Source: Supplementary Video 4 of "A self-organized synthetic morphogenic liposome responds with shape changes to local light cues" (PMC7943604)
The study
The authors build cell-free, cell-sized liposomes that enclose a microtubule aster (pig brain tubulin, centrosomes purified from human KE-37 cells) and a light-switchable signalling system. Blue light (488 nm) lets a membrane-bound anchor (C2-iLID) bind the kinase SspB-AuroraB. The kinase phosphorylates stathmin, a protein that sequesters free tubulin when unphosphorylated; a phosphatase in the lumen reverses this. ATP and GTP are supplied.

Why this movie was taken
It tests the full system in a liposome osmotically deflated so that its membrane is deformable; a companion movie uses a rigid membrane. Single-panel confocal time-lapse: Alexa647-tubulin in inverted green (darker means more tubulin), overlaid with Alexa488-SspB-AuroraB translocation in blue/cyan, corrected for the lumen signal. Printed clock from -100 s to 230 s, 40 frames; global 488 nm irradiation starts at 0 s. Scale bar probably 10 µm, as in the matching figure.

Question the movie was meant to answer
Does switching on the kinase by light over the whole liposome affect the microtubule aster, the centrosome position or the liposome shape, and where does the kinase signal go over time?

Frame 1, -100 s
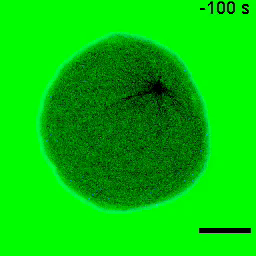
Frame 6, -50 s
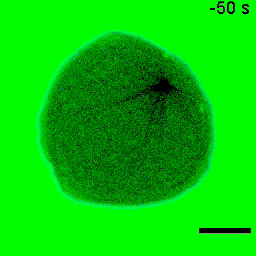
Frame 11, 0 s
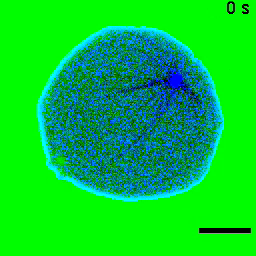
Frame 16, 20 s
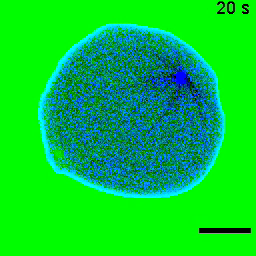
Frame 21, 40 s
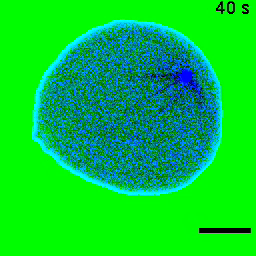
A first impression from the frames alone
The future point starts in the dark and travels with a tubulin-free body. The frames show a rounded corner by about -70 to -60 s. From -40 s a round body that excludes tubulin sits just inside it and stays beside it as the corner slides, until about 60 s. All of this starts before light. Sharing the slide suggests physical coupling rather than chance. The body may be a lipid particle, vesicle or membrane fold that seeds a high-curvature site, which a microtubule bundle later exploits (inference). If so, light may amplify a pre-existing defect, and the place where polarity appears would be set by membrane history rather than by the kinase.

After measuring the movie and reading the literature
The liposome's point forms before the light
In this one artificial cell the corner that becomes its point forms tens of seconds before the light and, with gaps, moves with a small trapped body for about two minutes; the paper already plots the early corner, and no test here shows that the body causes it.

First, the limits. This is one liposome in one plane, and whether the body causes the corner cannot be tested: there is no time-resolved z-stack, membrane dye or dark control, and the body-first sequence was seen in 0 of 5 other movies.

A deflated liposome holding a microtubule aster becomes pear-shaped while blue light recruits a kinase to its membrane. The first reader noticed that the future point is visible before the light and travels with a small round body that excludes tubulin.

Both observations hold. A ridge of high curvature runs from about -60 s, in the dark, to the final point at 230 s. The outline bulges by -70 s, and the corner is the sharpest place on it in frames 7-9, dips to background at frame 10, and is sharp again in light. The body enters the plane at -40 s, peaks at -20 s, and is followed with gaps to 20-36 s and weakly to 60-80 s, where detection overlaps noise. Over 14 frames it moves at -0.30 degrees per second, near the corner (-0.34 to -0.41) and about twice the centrosome's rate, with only moderate detrended correlation to the corner (0.35-0.59).

Light is not shown to be irrelevant. Mean bulge growth is alike in dark and light (0.089 and 0.092 per 100 s), but the last dark minute was slower, corner drift is faster in frames 11-23, and the centrosome turns faster in light.

That the body seeds the corner is weakly supported. The bulge precedes the body in this plane, and about half the final extension comes after the body is no longer reliably seen. Bodies without matching protrusions occur in 2 of 5 other movies, protrusions without a visible body in 3 of 5, and a body beside an existing protrusion in 1 of 5. Against this reading, corner and body sharpen in the same frame. The likeliest account, inferred, is that microtubules push out a corner and a vesicle rests in it, although no strong bundle points exactly at the corner here.

The source paper covers most of this. Fig. 5i plots the ridge before time zero, Fig. 5f shows the body, the text describes polar protrusions in this liposome, Supplementary Fig. 7f identifies such bodies as vesicles, and the authors told a reviewer that protrusion formation does not depend on them. What is left is the co-movement in one liposome. Membrane-deforming objects are known to attract on deflated vesicles (PMC11363220).

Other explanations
Body seeds the corner (first reader's inference), about 12%. For: co-movement and joint sharpening at -40 s. Against: earlier bulge without body in plane, growth after the body fades, no 'body first' case in 5 other movies, authors' statement that protrusion formation does not depend on vesicles (no count in the passage read). Untested: out-of-plane contact.
Common rotation carries both without specific coupling, about 20% (overlaps with passenger). For: centrosome, fibres and parts of the outline turn the same way. Against: body and corner turn about twice as fast as the centrosome.
Oil droplet or membrane fold rather than vesicle, about 13%: authors' lipid and kinase images of a similar body favour vesicle; this body was not stained.
Display artefact, below 2%: found in green alone in dark frames and visible in Fig. 5f at 0 and 24 s.
Light amplifies the pre-existing corner: cannot tell. Mean bulge growth is unchanged, but drift and centrosome turning are faster after onset, and there is no dark control of this liposome.

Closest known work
Nearest: PMC7943604 (source, opened). Same: the corner before light is plotted, this class of body is identified and dismissed, and polar protrusions arise in deflated liposomes from microtubules alone. Left as new: only the co-movement of one body with one corner, in one liposome.
PMC11363220 (passages opened): spheres that deform a deflated giant vesicle attract each other through membrane bending; same general physics, but outside particles and no cytoskeleton.
PMC12636076 (abstract start only): small giant vesicles engulfed by larger ones through depletion adhesion; no microtubules.
PMC12078856 (abstract start only): microtubules polymerised in hybrid vesicles; no vesicle-corner pairing in what was shown.
Later work citing the source was not traced.

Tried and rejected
A global search for the brightest tubulin-poor spot was dominated by edge effects, so I normalised by distance from the membrane. The first mask cut the top of the liposome; fixed in a check. The cross-movie body-corner test was rejected: main-movie circularity fell to 0.885 against 0.93-0.97 in a check, so outlines were unreliable, and many hits were noise. As run, it showed separation under 0.15 in 0.33 of main-movie hits and 0.16-0.22 in the other three, against 0.15 by chance, so it gives no support for a general association. A single bundle pointing at the corner was tested and not supported in plane. Frame 34 is defocused for the aster (centrosome misplaced). My earlier statement that drift shows no change at light onset was too strong and is withdrawn.

